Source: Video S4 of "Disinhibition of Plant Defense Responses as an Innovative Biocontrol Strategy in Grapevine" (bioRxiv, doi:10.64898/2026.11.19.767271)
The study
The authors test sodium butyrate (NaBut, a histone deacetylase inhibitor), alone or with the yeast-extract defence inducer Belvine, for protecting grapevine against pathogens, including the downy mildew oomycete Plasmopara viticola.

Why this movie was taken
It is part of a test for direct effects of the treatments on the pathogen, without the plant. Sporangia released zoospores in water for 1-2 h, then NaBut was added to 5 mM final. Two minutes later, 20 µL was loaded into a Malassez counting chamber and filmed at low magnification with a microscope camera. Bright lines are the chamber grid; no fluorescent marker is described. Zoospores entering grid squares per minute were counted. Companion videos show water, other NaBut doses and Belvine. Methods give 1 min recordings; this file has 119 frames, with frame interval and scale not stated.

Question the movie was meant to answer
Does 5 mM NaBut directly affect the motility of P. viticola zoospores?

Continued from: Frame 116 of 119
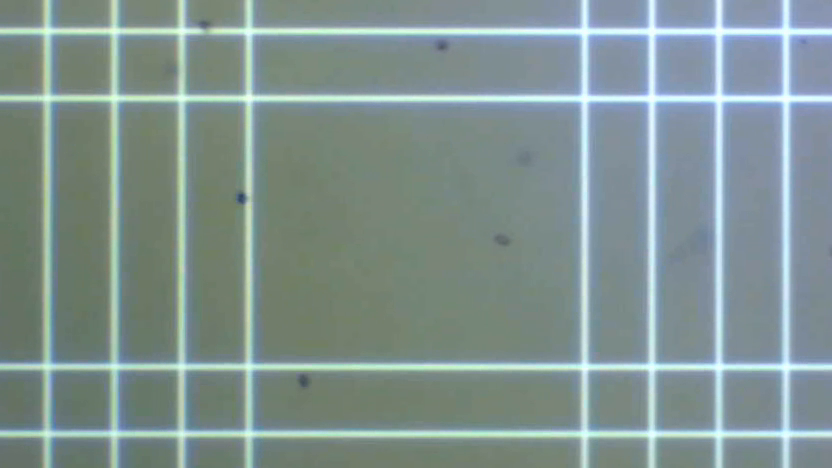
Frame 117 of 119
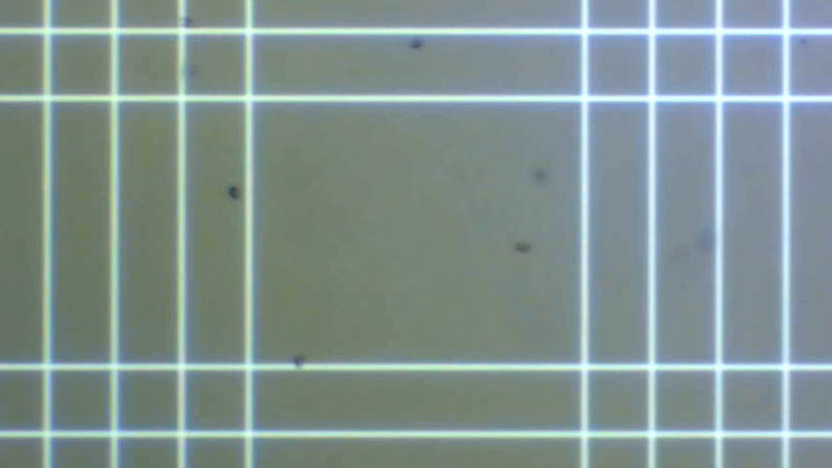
The zoospores are still generating thrust under NaBut, and one apparent laggard is moving normally again. The faint cell in the narrow columns, which had barely shifted, now goes about 16 µm sideways on standard Malassez ruling. That matches its neighbours, so its brief lag was probably a turn or swimming in depth, not early encystment. It heads opposite to the cell just above it, which crosses its column by about 14 µm; no shared current would do that.

Two other cells also move in opposite sideways directions, about 19 and 16 µm, while a third descends diagonally. The newcomer below the main square climbs another 15 µm or so and reaches the square's lower line.

Only the zoospore beside the grid line still lags, at about 7 µm. It now bends sideways as well as up, so its turn is probably unfinished. The slowing remains individual; one step cannot reveal a constant effect of NaBut on speed.

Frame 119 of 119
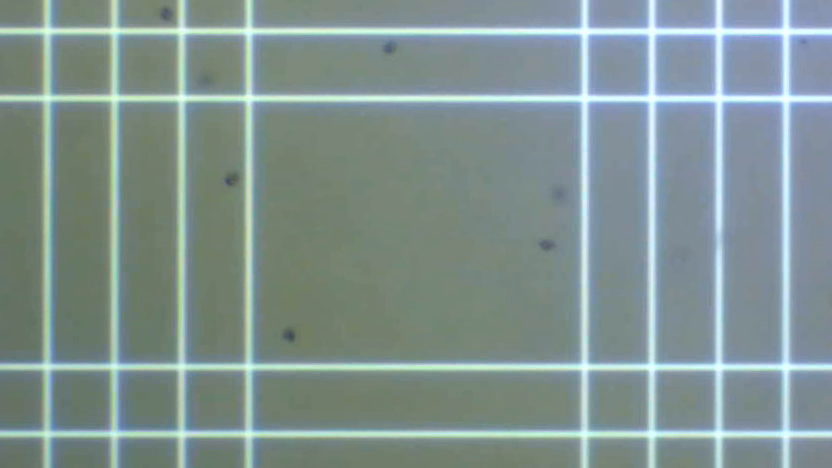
The zoospores are still swimming when the recording ends, so these few minutes in NaBut have not visibly shut down their flagella. Five hold up well, each moving about 15–22 µm on standard Malassez ruling. Two cells in the main square move toward the same grid line, the cell above it heads the opposite way, and the newcomer from below keeps climbing, now inside the square. The shared short-then-long step is again probably frame timing.

The zoospore beside the grid line makes only about 10 µm. It now climbs almost parallel to the line, so its sideways bend was brief. Its outline is rounder, but it speeds up with its neighbours in the last step, which favours rolling and slow turning over encystment. The very faint cells are too blurred to judge.

Overall, this movie argues against rapid general immobilisation by 5 mM NaBut. Uniform slowing, more frequent turning or later encystment remain possible; the water control and longer exposure would be needed to test them.

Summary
P. viticola* zoospores are wall-less swimmers. From other work, a front flagellum pulls the cell toward a stoma, where it encysts; in *Phytophthora parasitica* the trailing flagellum stops during turns while the front one changes its stroke (PMC9068220). Flagella are not resolved here, so their action is inferred from movement. From frames 1–8, several zoospores swim on independent headings, and from 8–23 one loops while others leave the field. Newcomers enter by frame 38. Straight runs alternate with slow turns: one swimmer turns from climbing to descending at 6–9, another lags and recovers repeatedly (23–47), and others do so at 69–97. Between 97 and 110 one cell wobbles nearly in place; it is gone by 112, probably out of the field, its fate unresolved. At frame 119 most clear cells are still moving. On standard Malassez ruling, fast cells cover about 9–10 µm per frame both early (1–8) and late (97–114), so there is no obvious decline. If the movie lasts one minute, that is roughly 20 µm/s, starting about two minutes after NaBut was added.

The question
Partly. If this is the 5 mM NaBut recording, the dose did not rapidly immobilise the zoospores or visibly weaken them over the recording. Opposed headings among neighbours (38–47, 114–117) rule out simple drift, and a faint non-swimming body shifts only about 10 µm between frames 61 and 119. In the companion water movie, tracked cells move at a median of 10.2 µm per frame and here at 9.3, so the low absolute speed is not due to butyrate. A slowing near 10% is possible but close to what these few tracks and unstated frame intervals could produce. In the 10 mM movie the median falls to about 3.4 µm per frame, with about half of cell time below 3 µm per frame against 7% here and 3% in water, so this comparison does detect lost motility. Most slow spells reverse both here (11 of 12) and in water (16 of 17). They are somewhat more frequent here (about 2.5 against 1.5 per 100 cell-frames), but too few to call. The field holds fewer moving cells than in water (about 3 against 8–9 per frame), so counts of zoospores entering squares would be lower. One field cannot tell loading from loss of swimmers before filming. Replicate fields and calibrated timing are needed.

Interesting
First, zoospores alternate runs with slow turns or stalls (38–45, 69–97, 97–114). The water movie shows such spells too, so they are probably normal steering, through a changed front-flagellum stroke or brief surface contact. I am fairly confident of the behaviour, less so of its cause. High-speed phase-contrast imaging of flagella, with and without NaBut, would test it.

Second, zoospores passed within about 24 µm (47–62) and 10 µm (90–97) in projection without gathering, and I saw no clear settling into cysts. Attraction and encystment may need host cues or higher density. Confidence is low, with few encounters at unknown depths. Three-dimensional tracking at several densities, with and without stomatal or leaf cues, would test it.

Third, the companion movies suggest a steep change between 5 and 10 mM, from nearly all cells swimming to about half of cell time nearly motionless. A threshold, for example when butyrate entry or salt load exceeds what the cell can buffer, would fit, but the fields may differ in settled cells before treatment. Confidence is low to moderate. Doses between 5 and 10 mM, with sodium chloride as an ionic control and the same cells filmed before and after addition, would test it.

